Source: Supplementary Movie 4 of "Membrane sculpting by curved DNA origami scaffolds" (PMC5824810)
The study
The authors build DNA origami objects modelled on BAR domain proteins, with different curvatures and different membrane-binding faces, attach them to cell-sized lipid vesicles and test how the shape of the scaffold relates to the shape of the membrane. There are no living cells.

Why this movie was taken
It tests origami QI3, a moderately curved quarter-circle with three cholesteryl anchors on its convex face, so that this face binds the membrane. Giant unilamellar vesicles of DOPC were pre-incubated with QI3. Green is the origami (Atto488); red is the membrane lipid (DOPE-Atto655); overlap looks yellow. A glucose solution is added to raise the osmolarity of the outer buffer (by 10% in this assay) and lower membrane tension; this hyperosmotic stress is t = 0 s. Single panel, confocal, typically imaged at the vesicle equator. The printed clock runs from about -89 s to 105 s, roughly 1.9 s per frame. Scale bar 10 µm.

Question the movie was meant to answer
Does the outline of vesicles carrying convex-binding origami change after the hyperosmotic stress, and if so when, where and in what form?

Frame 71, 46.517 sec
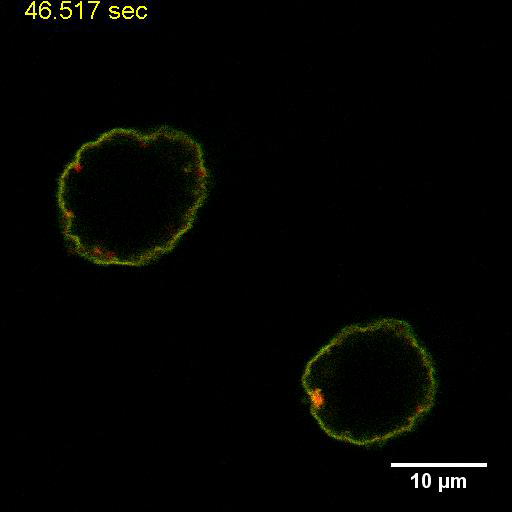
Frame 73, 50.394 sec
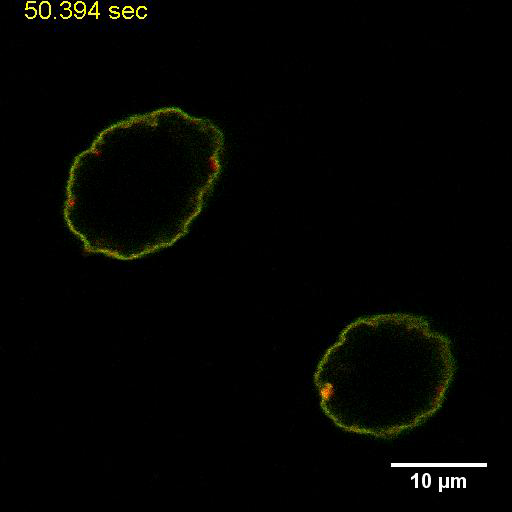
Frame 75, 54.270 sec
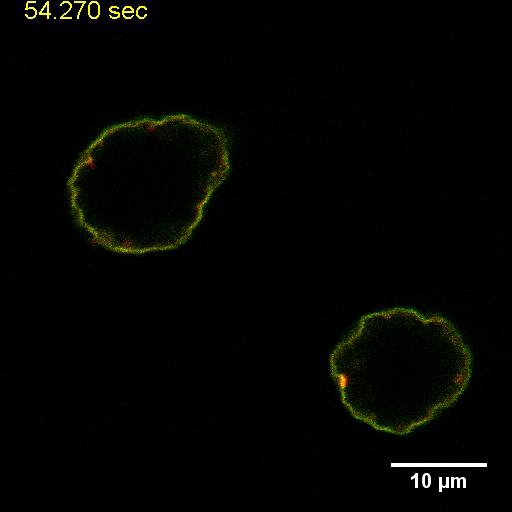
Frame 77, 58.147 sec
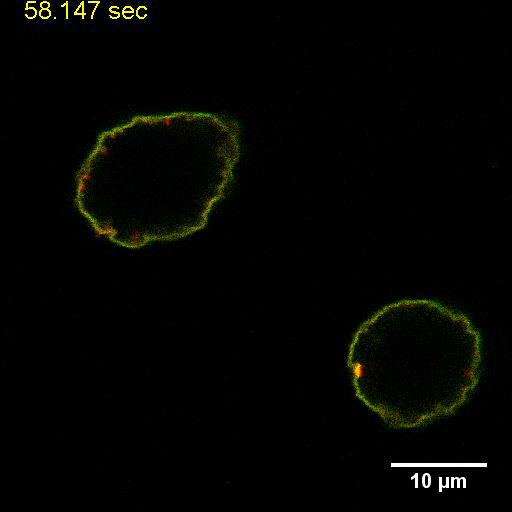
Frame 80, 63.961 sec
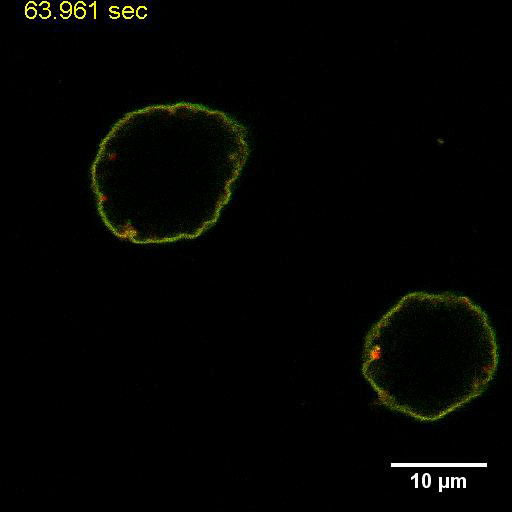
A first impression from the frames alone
Wall-attached body migrates one way around the smaller vesicle instead of wandering. Seen: between about 46 and 93 s the body moves from slightly below the vesicle's left pole to well above it. My rough reading of the sheets is about 15 degrees below to 35 degrees above, roughly 50 degrees or 5-6 µm of arc, with few reversals. The notes treat it as tethered but not as travelling. The pre-shock internal compartment on this vesicle reversed repeatedly, as thermal motion would. Bodies on the larger vesicle hold roughly fixed angles over the same period, so field rotation does not explain it. Inference: shear from the injected flow may drive membrane circulation or rotate the vesicle, or the body may slide along a curvature or coat-density gradient. A faint right-hand spot does not clearly co-rotate, which weakly favours sliding over rigid rotation.

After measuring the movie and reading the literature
One blob creeps one way around a vesicle
After the osmotic shock, 1 of 12 tracked lipid blobs crept about 6 micrometres clockwise along the edge of a small vesicle in 43 seconds; whether it slid along the membrane, was carried by flow, turned with the vesicle or simply drifted at random cannot be settled from this movie.

What cannot be tested comes first: there is no tracer in the bath or lumen, no marked patch of membrane and no second QI3 movie. The cause of the motion is therefore open.

What is seen is solid. On the smaller vesicle a body bright in lipid and in origami, sitting in an inward notch, forms one continuous track from frame 70 to 92. It moves clockwise from 24 degrees below the left pole to 33 above: 57 degrees, 6.4 µm, in 43 s. The first reader's estimate was good. Stage jumps and the refocus do not produce it. After frame 93 it dims and its identity is uncertain.

It is 1 of 12 tracked spots. Its travel exceeds what its own step size predicts for diffusion (p about 0.006), but correcting for the 12 tracks leaves p = 0.045. The first tracking method gave 7 reversals in 23 steps and a near-pause at frames 82-86. The pre-shock compartment, re-tracked, wandered both ways with 8 degrees net, as the reader said. Two of nine larger-vesicle spots were not fixed: they moved 18-20 degrees in opposite senses.

Did the vesicle turn? Probably not, but this is weaker than I first wrote. A right-hand mark stays near 347 degrees and its red excess beats all 300 randomised controls. Yet in the raw red channel it is not above the null maximum, and the right side is red-biased before the shock on both vesicles, so part of it is fixed to the microscope. Dents away from the body do not follow it, but they renew too fast for a strong test; the remaining red pattern gave mixed shifts. Rotation keeps about 20%.

Was it pushed by the injected solution? The speed is the same while the vesicle drifts and after it stops, and several spots next door stay near their angles, so a fading shear is not well supported. Local membrane flow plus diffusion fits best, untested. A curvature or coat gradient was not measured.

None of 3 other movies shows comparable migration, though wall bodies are common, including with unbound origami. That they exist is not special to the convex coat; whether the travel is cannot be told from one body.

The source paper shows such bodies only in stills (Fig. 3e, Supplementary Figs. 16 and 21). The nearest paper I opened, PMC12931262, already shows defects carried by membrane flow on giant vesicles. What remains is one modest, single-body example of low interest.

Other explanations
1. Plain diffusion, selected from many bodies (25%). For: family-wise p only 0.045 over 12 tracks; other spots have similar step sizes, 0.48-0.65 um against 0.43 um. Against: 5 of 5 four-frame steps one way. 2. Rotation or tank-treading in the image plane (20%). For: the fixed reference mark is partly a lab-fixed colour bias and not significant in raw red; body-excluded red pattern peaked at -7 and -6 deg at lags 3 and 4 (-7 and -10 expected), though +3 and -2 at lags 2 and 5. Against: discrete right-hand spot seen in several frames near a constant angle; averaging in the lab frame gives a sharper peak than averaging in the co-rotating frame, 23.9 versus 13.4, though the bias would help that too; dents do not co-shift. 3. Shear from injected glucose as the source of the flow (part of the 45%). Against: speed is unchanged while the vesicle drifts (-1.12 +/- 0.18 deg/s) and after it stops (-1.24 +/- 0.21), and does not fade by 87 s; spots at 155 and 197 deg on the larger vesicle stay near their angles (0.31 +/- 0.09 and 0.08 +/- 0.07 deg/s). For: two larger-vesicle spots moved 18-20 deg, opposite senses. 4. Curvature or coat-density gradient (8%): no gradient measured; outline roughness falls from 2.6 to 0.6 px over the same minute, a correlation only. 5. Different bodies or focus artefact (2% for frames 70-92): bright, continuous track, steady radius. After frame 93 identity is open, as another bright spot was near 150 deg at frame 69.

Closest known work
PMC12931262 (opened, passages): in DOPC giant vesicles an internally driven particle makes membrane defects trace vortex-like paths by local membrane flow, not rigid rotation; it also says external shear causes tank-treading and reorganises domains. Same: a marker moving along a fluid giant-vesicle membrane. Differs: magnetic drive, no origami, no osmotic shock. PMC6023006 (opened, passages): micron-sized domains on giant vesicles diffuse with D falling as 1/R; Brownian only. PMC13597639 (not opened, abstract only): adhered vesicles in shear flow deform and translate. PMC12511405 (not opened, abstract only): origami budding, no migration mentioned. Left as new: only that one origami-positive body, in its own inward notch, was seen to travel 6 um after an osmotic shock.

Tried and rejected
My earlier firm 'the vesicle did not turn' is withdrawn: the raw-red and pre-shock bias checks weaken its reference mark. First pre-shock tracking was pinned to the mask edge; redone. Dent correlation is a weak rotation test because dents renew within about 3 frames. Null-seeded trackers can return slopes of 1-2 deg/s on faint structure, so faint short tracks (for example 50 deg on the small vesicle) carry no weight. Long-axis angle of the larger vesicle drifted from about 35 to 20 deg, too noisy as a flow gauge. No consistent two-vortex pattern. Q0 'fast track' at 0-45 deg is several bodies entering focus. Measured D 0.04-0.05 um2/s is far below the Stokes value 0.4-0.7 for a 0.3-0.5 um body, so Stokes diffusion would explain the travel easily but not the small steps. Literature searches on vesicle membrane flow were mostly off topic.

